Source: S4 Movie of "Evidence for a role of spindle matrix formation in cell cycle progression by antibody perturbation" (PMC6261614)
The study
The authors film living syncytial Drosophila embryos, in which many nuclei share one cytoplasm, to ask how the spindle matrix, a membrane-less protein assembly that embeds the microtubule spindle, relates to the cell cycle. They inject antibodies or drugs and follow fluorescently tagged proteins by confocal time-lapse.

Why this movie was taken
It follows a second spindle matrix protein in embryos injected with an antibody (mAb 6H11) against the matrix protein Chromator. The embryo expresses Megator-YFP (green, a nuclear protein that is part of the spindle matrix) and Tubulin-mCherry (red, tubulin, both free and in microtubules). Chromosomes are not labelled. The antibody was injected at interphase, before nuclear envelope breakdown; the movie starts at metaphase of the mitosis that followed. Single panel, two colours merged. It covers 35 min 40 s, about 20 s per distinct frame (estimated from the frame count); an unperturbed cycle at this stage takes about 10 min. Scale not given.

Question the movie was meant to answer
After injection of the Chromator antibody, where are Megator and tubulin over time, and how do the nuclei progress through the cell cycle?

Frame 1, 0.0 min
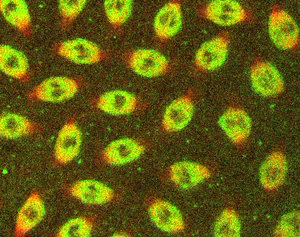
Each spindle in this field belongs to one of many nuclei dividing almost in step in the shared cytoplasm of a syncytial embryo. In these embryos the nuclear envelope opens mainly near the poles, and remnants persist around the spindle. Megator, a Tpr-family protein of the nuclear pore basket and interior, redistributes into the spindle matrix with Chromator. That matrix is proposed to concentrate tubulin and support spindle assembly and mitotic progression. Normally, anaphase separates the chromosomes within minutes, the spindle disassembles, and Megator is re-imported into two daughter nuclei. The antibody tests whether this exit still proceeds when Chromator is perturbed.

All the nuclei are now in a metaphase-like state: each has one compact, mostly bipolar spindle, with no sign of separating daughters. Megator fills the spindle body well above its cytoplasmic level, so the antibody has not prevented its accumulation there. Tubulin overlaps it and extends past it at the poles, probably as centrosomal and astral microtubules. Both markers are depleted from an irregular central region, most likely where the unlabelled chromosomes exclude them. A few spindles are rounder, with less distinct poles; they may be tilted or already affected by the antibody, and one frame cannot distinguish these.

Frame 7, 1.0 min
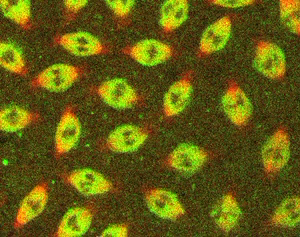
The spindles hold their metaphase-like state: after a minute none has elongated or split Megator into two daughter masses. Megator still fills each spindle body around the central, probably chromosomal, region of depletion, and tubulin still extends past it at the poles. A steady-state metaphase spindle looks static like this while its microtubules turn over, so one minute cannot yet separate an arrest from the normal wait before anaphase.

The clearest change is in a few of the rounder spindles. One gains a pointed, tubulin-rich pole and a more fusiform outline over the first 40 s, and a neighbour's pole also becomes more distinct. Either microtubules are still focusing at these poles, or the spindles are tilting into the optical section. Both readings argue against a fixed antibody defect in these spindles. The nuclei shift together, most at one side of the field, which probably reflects cortical movement or embryo drift rather than spindle forces.

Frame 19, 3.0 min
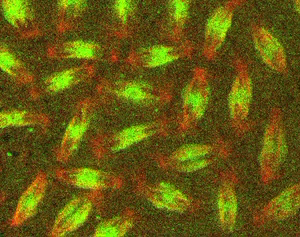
The nuclei enter anaphase almost together, so the earlier hold was a metaphase wait rather than an arrest. Little changes until about 2.0 min. Within the next 40 to 60 s most spindles lengthen and narrow, and the central region of depletion disappears as Megator fills it. The unlabelled chromosomes have most likely left the equator, opening the midzone to matrix. The change starts earlier in some spindles than in others, and those toward one side of the field lag, as expected of the mitotic waves known in this syncytium.

By 3.0 min Megator is concentrated in the spindle middle in many nuclei, while tubulin loses its dense overlap with it and spreads toward more widely separated poles. That fits kinetochore-fibre shortening and spindle elongation after loss of cohesion and, probably, cyclin B breakdown. The rounder spindles elongate too. The antibody therefore does not block anaphase onset here, though no daughter nuclei are visible yet.

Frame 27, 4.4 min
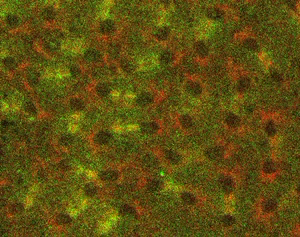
The nuclei complete anaphase and enter telophase, so each spindle yields two daughters. By 3.5 min Megator has retreated from the spindle ends into a short block in the midzone. From about 3.7 min, round regions poor in both Megator and tubulin appear on either side of it, each next to tubulin-rich material at the former pole, probably the centrosome and its asters. These regions are most likely the separated chromosome masses or reforming daughter nuclei. They become more distinct by 4.4 min, and the lagging spindles produce them too.

The midzone then comes apart quickly: from 3.9 to 4.4 min Megator falls there to near cytoplasmic level. Some spindles leave only a narrow central bundle containing both markers, split into two segments by a gap, resembling a midbody-like remnant. Megator has probably dispersed into the cytoplasm, because the daughters have not visibly taken it up. Whether this is normal import delay or an antibody effect is still open.

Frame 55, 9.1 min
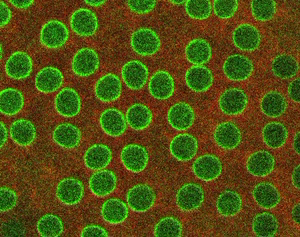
The daughter nuclei rebuild their envelopes and return to interphase, so the antibody has not blocked mitotic exit. The Megator-poor regions were indeed reforming nuclei, and their lag in uptake was brief. Megator begins to fill some by 5.2 min and exceeds its cytoplasmic level in many by 5.9 min, as the last midzone remnants disappear. The cytoplasmic pool falls as the nuclei fill, which fits import through newly assembled pores.

Megator enters the nuclear interior first; a distinct rim follows from about 6.7 to 7.6 min and is strong in most nuclei by 9.1 min. The rim probably reflects Megator joining pore baskets as pores mature. Meanwhile the nuclei round up and nearly double in diameter, probably through import and chromatin decondensation. Tubulin stays outside, evidence of a working barrier, and its asters fade into a diffuse cytoplasmic pool.

Nuclei toward one side fill later and remain dimmer, from later exit, uneven antibody or a different optical depth. Whether these nuclei can enter another mitosis is untested.

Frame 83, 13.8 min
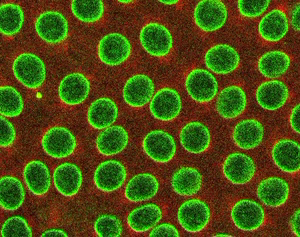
The nuclei keep growing behind closed envelopes, with no spindle yet. Tubulin is still excluded, and Megator keeps a continuous rim around a filled interior. The rim strengthens and cytoplasmic Megator falls further, consistent with continued import and incorporation into pore baskets. Diameters increase by only about 10 to 15%, much more slowly than just after mitosis, and some nuclei become oval. From about 12 min the nuclear centre becomes slightly poorer in Megator than the margin.

Tubulin is reorganising outside them. From about 10.6 to 11.4 min it gathers against the nuclear surface, often in patches at one side or opposite sides, probably microtubules nucleated by centrosomes. Such asters normally precede spindle assembly, but here no spindle forms.

By now, about 11.5 min after anaphase began, a 10 min cycle would have returned them to anaphase. In this study's control-antibody embryo, though, envelopes open about 10 min after anaphase onset and the next anaphase comes at about 14 min, so here only envelope opening may be slightly late. Interphase may also be ending: in a companion embryo given the Chromator antibody, labelled histone condenses inside closed nuclei from about 7 to 9 min after anaphase onset. The dimmest nuclei drift out of view, so whether they fully caught up is unknown.

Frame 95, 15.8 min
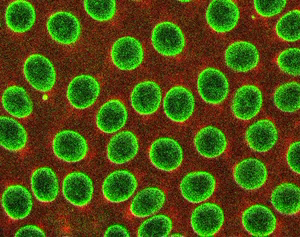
The nuclei stay closed, now about 13 min after anaphase began, and the delay before envelope breakdown is growing. In the control embryo of this study envelopes had opened by about 10 min. Megator still forms a continuous rim and tubulin remains outside, so the nuclear barrier is holding. If envelopes were opening at the poles, tubulin should enter and the Megator rim should break up there; neither happens.

The centre of most nuclei is now distinctly poorer in Megator than the margin. In a companion embryo with the same antibody, histone-labelled chromosomes are condensing inside closed nuclei by this stage, so the poor centre is probably condensing chromatin. That would make this a prophase-like state rather than plain interphase, although chromosomes are unlabelled here.

Nuclear growth has nearly stopped, with most nuclei changing by only a few percent. One small nucleus enlarges and another gains a sharper rim, but both probably moved into better focus as the whole layer drifted.

Tubulin persists as patches against the nuclear surface, sometimes on opposite sides, without growing into strong asters or a spindle. Lack of cyclin is an unlikely cause, because in another companion embryo Cyclin B accumulates in closed nuclei around condensed chromosomes; Cdk1 activity itself is not reported.

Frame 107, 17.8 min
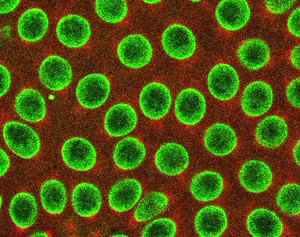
The nuclei still hold before envelope breakdown, now about 15 min after anaphase began, and the whole field shares the delay. Megator keeps its rim in nearly all of them and tubulin stays outside. Tubulin remains in modest perinuclear caps, so the centrosomes are probably still nucleating microtubules without building asters strong enough for a spindle.

Inside many nuclei, a Megator-poor zone, often off-centre, contrasts with a broader Megator-rich margin, and the mean interior signal rises by about a tenth while the rim does not. The control embryo shows the same change, an uneven, brighter interior and a less dominant rim, in the last minutes before its envelopes open. The nuclei here therefore probably reach a prophase-like state, with condensing chromosomes excluding Megator, and stop there. A section closer to the nuclear cap would also broaden the margin, so depth may contribute.

One nucleus squeezed between neighbours gradually loses its sharp rim and turns granular. Because tubulin does not visibly fill it and no spindle forms, it is probably slipping out of the focal plane, with its envelope cut at a grazing angle, rather than entering mitosis. One oval nucleus rounds up, probably through tilt or changing contact, while others stay oval.

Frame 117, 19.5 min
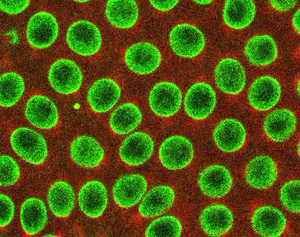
The nuclei remain held before envelope breakdown, now about 17 min after anaphase began. Megator still outlines closed envelopes, tubulin is still kept out, and the perinuclear tubulin caps neither sharpen into strong asters nor spread into the nuclei. No nucleus in view leads the others toward mitosis, so whatever holds them back acts across the shared cytoplasm or on all of them alike. What that is remains a guess.

The squeezed nucleus supports the earlier reading: its interior fills with Megator again and its rim returns by 19.5 min, so its envelope had not broken down. Meanwhile a nucleus a few neighbours away turns more granular and its rim softens from about 19.0 min, with no influx of tubulin, most likely because the section now grazes its cap. The Megator-poor interior zones also fade in some nuclei while persisting in others, so section depth affects how clearly they show.

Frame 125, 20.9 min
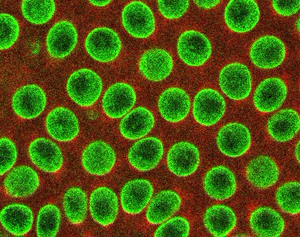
The nuclei stay held before envelope breakdown, now about 18 min after anaphase began. Their size hardly changes, nearly all keep a continuous Megator rim, and tubulin forms only modest perinuclear caps, with no strengthening asters or spindles.

A few scattered nuclei, separated by neighbours with sharp rims, become evenly granular from about 20.0 min as their rims soften. Megator there stays well above the cytoplasmic level and tubulin does not enter, so the section is more likely grazing their caps than catching local envelope breakdown; mitotic entry would also be expected to spread as a wave rather than pick out isolated nuclei.

The nuclear layer is being slowly compressed: nuclei on one side advance while those opposite barely move, so spacing tightens. Some oval nuclei look rounder, which could be tilt or changing contact.

A small cytoplasmic body bright in both channels is replaced by a faint smear between 20.4 and 20.7 min. It probably left the focal plane, though rapid dispersal is possible; its identity is unknown.

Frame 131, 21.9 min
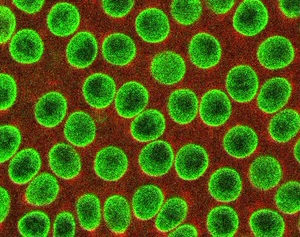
The nuclei stay held before envelope breakdown, now about 19 min after anaphase began. Their closed Megator rims still exclude tubulin, and the perinuclear tubulin caps build neither strong asters nor spindles.

Two of the evenly granular nuclei regain clearer rims and darker interiors, while others remain granular. This recovery fits a section grazing their caps rather than envelope breakdown. The small cytoplasmic body supports the same reading: it returns as a compact, Megator-bright spot at 21.2 min, then fades to a faint smear by 21.9 min. It had therefore most likely left the focal plane earlier, not dispersed.

The compression of the nuclear layer continues. Nuclei on one side travel several times farther than those on the opposite side, so spacing tightens along the direction of movement and a few nuclei change outline. Cytoplasmic streaming or cortical contraction could produce this without any spindle in view. In normal embryos collective nuclear displacements follow the wavefronts of metaphase and anaphase (PMC3813724), so a mitotic wave outside the field is another possible source.

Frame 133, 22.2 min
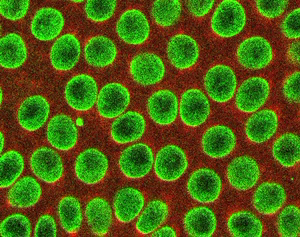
The nuclei are still held before envelope breakdown, now about 19.5 min after anaphase began. Megator keeps closed outlines around nuclei of unchanged size and tubulin stays out, so nothing in this 20 s points to envelope breakdown. Tubulin halos look slightly clearer around some nuclei while their Megator-poor interiors look less distinct. With the field moving at the same time, this is more likely a small change in section depth than centrosomes beginning to build asters.

The small cytoplasmic body reappears beside the same nucleus as a compact spot, with Megator about as bright as in a nuclear rim. Its repeated return confirms a persistent structure crossing the focal plane; it could be a Megator aggregate or a tiny micronucleus, but nothing here identifies it.

The whole field jumps opposite to its earlier drift, by more than half a nuclear diameter. A reversal this sudden and nearly uniform is probably the embryo or the view being shifted, not cytoplasmic flow. The nuclei on the previously advancing side are displaced less than the rest, so the slower compression of the layer continues underneath.

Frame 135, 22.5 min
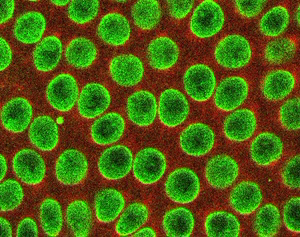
The nuclei remain held before envelope breakdown, now almost 20 min after anaphase began. Their sizes and closed Megator rims are essentially unchanged, tubulin stays outside in thin perinuclear halos, and no asters or spindles are building. A block before mitosis, rather than a slow approach to it, is becoming the likelier reading, though only the eventual outcome can decide.

The field makes a second jump of more than half a nuclear diameter in the same direction as the one 20 s earlier, nearly in unison across all nuclei. Motion this abrupt and uniform is probably a shift of the embryo or the view. The small difference between sides is about what the slow compression alone had been producing, so the layer is probably still tightening. The small Megator-bright body travels with its neighbouring nucleus. A dimmer nucleus with a soft rim comes into view in the newly exposed region; its small profile and only partly reduced tubulin signal fit a cut near its cap.

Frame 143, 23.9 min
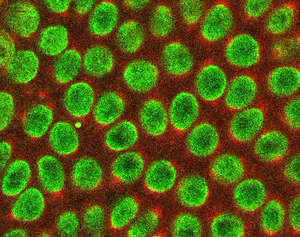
Most nuclei remain held before envelope breakdown, about 21 min after anaphase began, but nuclei at one edge begin to lose their barrier to tubulin. By 23.5 min one of them holds tubulin at about 80% of the cytoplasmic level, against under half in most others, while its profile stays broad. This precedes an abrupt depth change at 23.9 min, and equally Megator-bright nuclei elsewhere still exclude tubulin, so neither grazed caps nor bleed-through explains it well. At 23.9 min tubulin streaks also cross a neighbour at that edge, inside or over it. Partial envelope opening is the likeliest reading, but no spindle is visible.

Perinuclear tubulin becomes patchier and brighter at 23.9 min, often at opposite ends of a nucleus. At the same moment many nuclear profiles shrink, rims soften and Megator-poor interiors fade. The section has therefore probably moved toward the nuclear caps, where centrosomes normally sit in this syncytium, although some growth of asters cannot be excluded.

The small Megator-bright body meets its neighbouring nucleus from 23.1 to 23.4 min, looking like a bud, then separates again by 23.7 min. Transient contact or overlap in depth is likelier than fusion; a hidden membrane tether remains possible.

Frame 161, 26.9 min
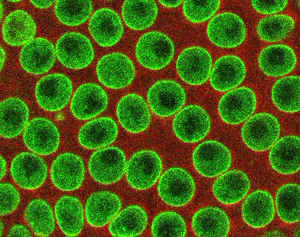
A graded loss of the nuclear barrier is now clear at one edge of the field, while the other nuclei stay closed, about 24 min after anaphase began. With focus restored at 24.2 min, several edge nuclei contain tubulin at about 70 to 110% of the cytoplasmic level, against about 40% in most others, and it is highest nearest the edge. They keep a Megator outline and look wider than most neighbours, and no spindle forms in those fully in view. Partial envelope opening fits best: in companion embryos with the same antibody, swollen nuclei that admit tracer or tubulin border the arrested ones, and in one such embryo spindles form beyond them.

Elsewhere the bright tubulin patches of 23.9 min fade by 24.4 to 24.9 min into thin halos, so they were not a start toward spindle assembly. Profiles widen by roughly a quarter. The first part is probably refocusing, but sharply rimmed nuclei finish about 10 to 15% wider than at 20.9 to 22.2 min, so slow swelling is also likely. Deep, often off-centre Megator-poor zones accompany the sharpest rims, consistent with condensed chromatin excluding Megator.

From about 25.5 min the layer reverses and moves back toward the tubulin-admitting edge, carrying most of those nuclei out of view by 26.9 min.

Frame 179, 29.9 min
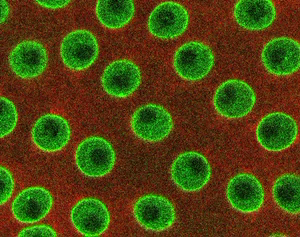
The nuclei remain held before envelope breakdown, now about 27 min after anaphase began, but they lose their tight packing. They move apart without dividing, fastest between about 26.9 and 28.5 min. All move back toward the edge where tubulin-admitting nuclei had appeared, those nearest it much farther, so only about half as many remain in view. This opens broad stretches of cytoplasm. Diameters rise only about 5%, so this is true separation. In companion embryos with the same antibody, nuclei crowd and then spread as bordering nuclei enter and leave a mitotic state, and normal nuclear displacements follow mitotic wavefronts (PMC3813724). The release of such a wave outside the field is therefore a good explanation; cortical stretching or weaker anchoring is possible, but actin is unlabelled.

Megator outlines closed envelopes and tubulin stays outside every nucleus in the later part of this interval, thinning to faint halos with occasional small patches and no spindles. Most nuclei become rounder as they lose contact, so crowding probably caused part of the earlier oval shapes.

Nearly every nucleus now shows a deep Megator-poor zone, often off-centre, that persists as it travels. This fits an internal compartment rather than a focus effect, most likely condensed chromosomes.

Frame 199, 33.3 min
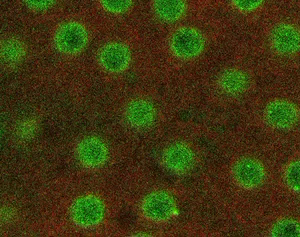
The nuclei still hold before envelope breakdown, about 31 min after anaphase began, more than twice the 14 min cycle of the control embryo in this study, which makes a block before mitosis the strongest reading. Until 32.1 min most keep their diameters, sharp Megator rims and deep, off-centre Megator-poor zones, tubulin stays outside in faint halos, and the spreading slows to small shifts, apart from one uniform jump of the field near 30.3 min that is probably repositioning.

From 32.8 to 33.3 min the profiles shrink by about a fifth and the rims blur, with nuclei toward one side almost vanishing. Envelope breakdown is unlikely: Megator stays in compact discs, and no tubulin gathers into spindles. The nuclei have more likely moved relative to the section, which now cuts their caps at a tilt. Faint, round cytoplasmic bodies, perhaps yolk, appear without the tubulin patches seen at 23.9 min, so these may be the inner caps, with the centrosomes out of plane.

One nucleus carries a bright Megator spot at its edge, visible in places since 30.5 min; it could be an envelope bleb or an attached aggregate.

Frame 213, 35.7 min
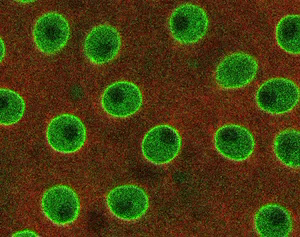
The nuclei in view end the movie still closed and without spindles, about 33 min after anaphase began, so the 33.3 min blur was not envelope breakdown. Megator-poor zones reappear from 33.7 min. By 35.7 min, sharp Megator rims and earlier diameters have returned even in the nuclei that had nearly vanished. Recovery this fast, with a slight relapse at 34.8 min, fits refocusing rather than envelopes reassembling. Tubulin stays outside without forming asters or spindles.

The Megator-poor zones are now compact and clearly off-centre, about a sixth of the profile in area. In a companion embryo with the same antibody, labelled histone ends as a similarly compact, often off-centre clump in a swollen closed nucleus, so condensed chromosomes are the likeliest content. The nuclei are therefore probably stalled in a prophase-like state, not in ordinary interphase.

The Megator spot on one nucleus fades by 34.8 min and is gone by 35.3 min, leaving a smooth rim; it probably left the section. Several isolated nuclei are clearly oval, so crowding alone cannot explain that shape.

The treated embryo therefore completed one mitosis and rebuilt nuclei that import Megator, but these failed to enter the next for more than two control cycles. The study's control-antibody embryo completed its next mitosis and began another within 34 min, so injection alone or a naturally long interphase is an unlikely cause. Perhaps antibody reached Chromator while the envelopes were open and was then retained in the nuclei.

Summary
Nuclei in the syncytium share one cytoplasm, so cell-cycle regulators can act on them nearly together, while each nucleus builds its own spindle and envelope. At 0 min Megator filled metaphase spindles, with tubulin overlapping it and extending to the poles. Anaphase began at about 2 to 3 min. Megator shifted to the midzone by 3.5 min, then dispersed at about 4 min. From 5.2 min it entered daughter nuclei, forming rims in most by 9.1 min as tubulin stayed outside, evidence of restored import and a working barrier.

Most nuclei then stayed closed until 35.7 min without assembling spindles. From about 12 to 16 min a Megator-poor centre appeared, later becoming a compact, off-centre zone. Tubulin formed perinuclear patches from about 11 min, appeared brightest near 23.9 min, probably helped by section depth, and later thinned. Between about 23 and 27 min several nuclei at one edge admitted tubulin, up to about the cytoplasmic level, without a visible spindle. The layer tightened from about 19.5 min, then reversed and spread, mainly from 26.9 to 28.9 min. Sharply rimmed nuclei were about 40% wider at 35.7 than at 9.1 min. Blurring near 33 min reversed, so it was probably focus change.

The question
The movie answers the localisation question clearly. Megator moved from spindle (0 min) to midzone, then into the nuclear interior and rim (9.1 to 35.7 min). Tubulin moved from spindles to a cytoplasmic pool with perinuclear patches, and entered only some edge nuclei.

It answers the cell-cycle question partly. The nuclei completed the mitosis under way, but those followed to the end did not visibly enter another for about 33 min after anaphase onset; 9.1, 20.9 and 35.7 min show this. The control-antibody embryo of this study opened its envelopes about 10 min after anaphase, divided again at about 14 min and began a further mitosis within 34 min, so injection alone does not cause the block. In companion embryos given the Chromator antibody, chromosomes condense and Cyclin B accumulates inside closed nuclei. An arrest before envelope breakdown, with condensed chromosomes, therefore fits better than an interphase arrest. Chromosomes are unlabelled here, and neither DNA replication nor Cdk1 activity is reported; why Chromator perturbation would block envelope breakdown remains open.

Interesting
1. Nuclei filled fairly evenly at 9.1 min develop deep, off-centre Megator-poor zones by 35.7 min. Histone-labelled companion nuclei compact their chromosomes with similar timing and position, so condensed chromosomes are the likeliest content; a nucleolus-like compartment is less likely. I am confident in the zones and moderately in their identity. Histone-RFP with Megator-YFP, imaged in z-stacks, would test this.

2. Some edge nuclei admit tubulin while others stay closed, as at 25.4 min. Their partial opening may mark a boundary between arrested nuclei and a mitotic wave stopped or weakened by uneven antibody, as in companion embryos where nuclei beyond that boundary form spindles. I am confident that tubulin entered, less so of the cause. A labelled antibody and an inert dextran tracer, viewed over the whole embryo, would test this.

3. Nuclei crowd, then spread apart without dividing, and sharply rimmed ones are 10 to 15% wider at 35.7 than at 20.9 min after a plateau from about 15 to 24 min. A mitotic wave outside the field could push and release the layer, while continued import swells the nuclei; flattening or weakened cortical anchoring could also contribute. I am confident in the separation, moderately in the swelling. Whole-embryo imaging with actin and volume measurements would distinguish these.

